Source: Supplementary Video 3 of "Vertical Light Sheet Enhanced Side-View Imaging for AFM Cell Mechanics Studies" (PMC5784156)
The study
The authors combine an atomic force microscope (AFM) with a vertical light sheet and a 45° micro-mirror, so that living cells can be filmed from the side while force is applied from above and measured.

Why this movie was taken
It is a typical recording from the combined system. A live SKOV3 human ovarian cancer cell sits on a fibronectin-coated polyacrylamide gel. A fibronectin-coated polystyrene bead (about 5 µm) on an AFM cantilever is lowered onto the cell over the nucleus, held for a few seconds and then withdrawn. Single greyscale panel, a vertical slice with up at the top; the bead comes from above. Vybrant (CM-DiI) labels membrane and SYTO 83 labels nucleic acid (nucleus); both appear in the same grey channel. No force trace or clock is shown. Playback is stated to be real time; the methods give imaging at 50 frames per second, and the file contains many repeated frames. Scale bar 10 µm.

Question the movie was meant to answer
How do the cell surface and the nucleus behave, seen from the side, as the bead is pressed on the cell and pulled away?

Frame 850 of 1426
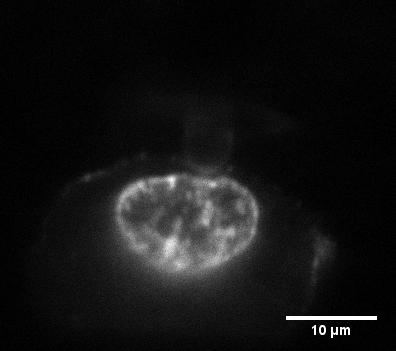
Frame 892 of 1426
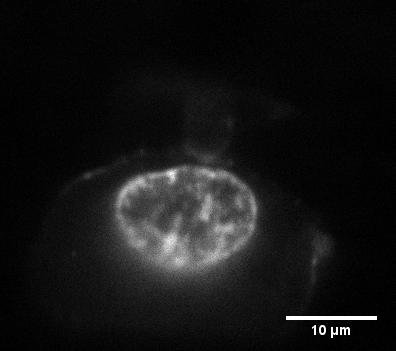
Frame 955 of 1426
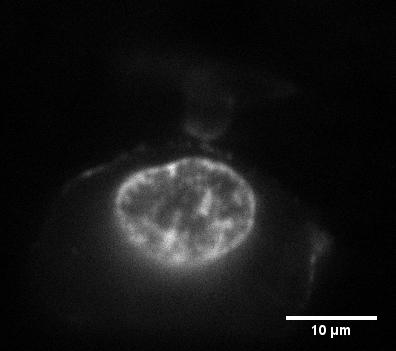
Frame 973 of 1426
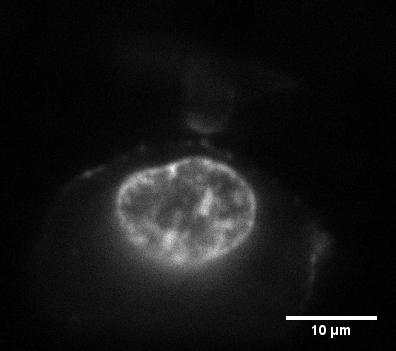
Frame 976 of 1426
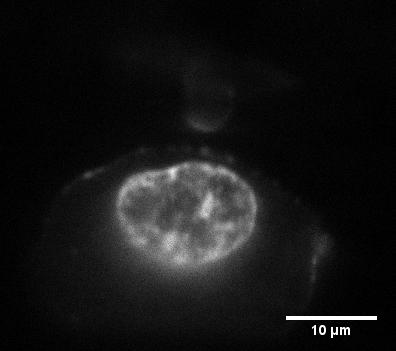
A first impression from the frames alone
Adhesion at the cell surface lifts and stretches the nucleus beyond its resting shape. Seen: the roof is near its unloaded height at 892, then rises about 1 µm above rest by about 967. The lower edge rises less, so the nucleus becomes about 0.5–0.7 µm taller. The roof drops about 0.4 µm between 973 and 976, together with the apical punctum. The bead never touches the envelope, and a layer of cytoplasm that thickens during withdrawal lies between them. Inference: tensile force reaches the nucleus through cortex and cytoskeleton (actin, LINC complexes), or through suction and viscous coupling in the cytoplasm. The roof forms a broad dome rather than a peak, so the pull is spread out or hydraulic. Elastic recoil from the indentation alone should stop near rest.

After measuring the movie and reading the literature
Sticky bead lifts and stretches the nucleus
In 2 of 2 filmed cells from which a sticky bead was pulled away, the top of the nucleus was drawn above its resting height and the nuclear outline grew taller (about 0.6 µm in this cell, 0.14 µm in the other) until the bead let go, an effect the source paper already plots for the second cell.

First, what could not be tested: no imaging with non-adhesive beads, one pull speed, no drug or LINC perturbation, no 3D shape, and no force trace for this cell. The cause is therefore inferred and the mechanism untested. The claim covers two cells, one pull each.

As the fibronectin bead is withdrawn, the nuclear roof does not stop at rest. It passes rest near frame 892, reaches 1.19 µm above its pre-contact position (1.0 µm above its post-release position) at 967, and falls 0.49 µm between 973 and 976 as the bead comes free. The observation is confirmed.

The motion divides in two. The lower edge, debris 13 µm to one side and a cortical spot 13 µm to the other rise about 0.3–0.4 µm, while the burned-in scale bar is still. That part is cell-body lift. The remaining 0.6 µm is a taller nuclear profile (0.4–0.6 across thresholds). Texture registration, independent of the outline, gives 6% vertical and no horizontal strain, falling to 2% at 976. Against this, the first small drop (967→970) changes lift and not height, and the right edge rises more below than above. Texture correlation of 0.89 leaves a change of section plane possible. The cytoplasmic layer is thicker than after release, hardly thicker than before contact.

Video 5 repeats the effect (1 of 1) more weakly: roof +0.18 µm, height +0.14 µm. Its force trace shows the roof still 0.19 µm below rest at zero force, rising above rest only under strong pull, and returning with the last force drops. That excludes elastic rebound in that cell and makes it improbable here. Event by event, the roof falls at 4 of 5 force drops above 3 nN, but height clearly at 2 of 5; strict proportionality to force is not shown. My digitised peak force also exceeds that in Figs 4–5.

Cytoskeletal and fluid coupling are not separated here; the broad dome fits both. Uncoated beads adhere with under 300 pN, without images.

The paper already has this. Its text says the nucleus top was displaced upward until rupture, Fig. 4b plots top against bottom, and the Discussion gives the integrin–cytoskeleton–LINC reading. Nearest outside work opened, PMC7524734, shows integrin-bead chromatin stretching abolished by latrunculin. What remains is a larger example, a pre-contact comparison and the split of lift from stretch. I score it low.

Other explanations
1. Elastic rebound from the dent: about 3%. Against: Video 5 roof below rest at zero force; overshoot collapses at release in 2 of 2 cells. Not testable by force in Video 3.
2. Rigid lift or image shift: explains about 0.4 of 1.0 µm, and all of the 967→970 step. Against as full cause: roof exceeds lower edge by about 0.6 µm; lateral shifts differ (-0.06 left, -0.33 right).
3. Different section of a tilted or shifted nucleus: about 15–20% as main cause of the height gain. For: texture correlation 0.89, section area +2.6%, width unchanged, right edge tilting. Against: height falls with release at constant width; same sign in Video 5. Untested in 3D.
4. Hydraulic or suction pull: not excluded. A broad dome fits it and also fits stress spread through about 1 µm of cytoplasm. One speed only. In other cells latrunculin A abolished force-induced chromatin deformation (PMC7524734), which favours a cytoskeletal carrier only by analogy.
5. Bleaching or threshold artefact: about 2%; thresholds are scaled per frame and texture registration agrees.

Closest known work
PMC5784156 (source; opened): nearest. Same effect and interpretation with synchronised force in another cell. Left as new: only the larger amplitude, pre-contact comparison and the split of lift from stretch in one more cell.
PMC7524734 (opened, passages): integrin-bound magnetic beads stretch chromatin in CHO cells; abolished by 5 min latrunculin A. Same principle; twisting rather than vertical pull, chromatin spots rather than nuclear outline.
PMC7234992 (opened, passages): later AFM–light sheet instrument; passages concern phagocytosis and vimentin, not pulling on the nucleus.
PMC3526782 (search opening only): AFM pulling by fibronectin bead; zyxin, not nucleus.
PMC8051949 (search opening only): integrin-dependent LINC tension by sensor.

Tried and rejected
Roof columns x = 200–215 fail while the bead touches (bright bead base joins the roof), so x = 185–200 was used. Template tracking of apical puncta unreliable under the bead; peak finding used, itself wrong at 946–958. Bounding-box height at 886–895 inflated by the bead. First force digitisation failed and its membrane track locked on the roof; redone, where the early x = 510 membrane track is also unreliable. Event detection in a check returned one false event (frame 145, 0.8 nN), excluded from the count. Video 5 scale (0.108 µm/px) inferred from nuclear height in Fig. 4a. Gel sinking versus cell-body deformation not separable in the images; the gel is 50–60 kPa, so cell-body deformation is more likely (inference).

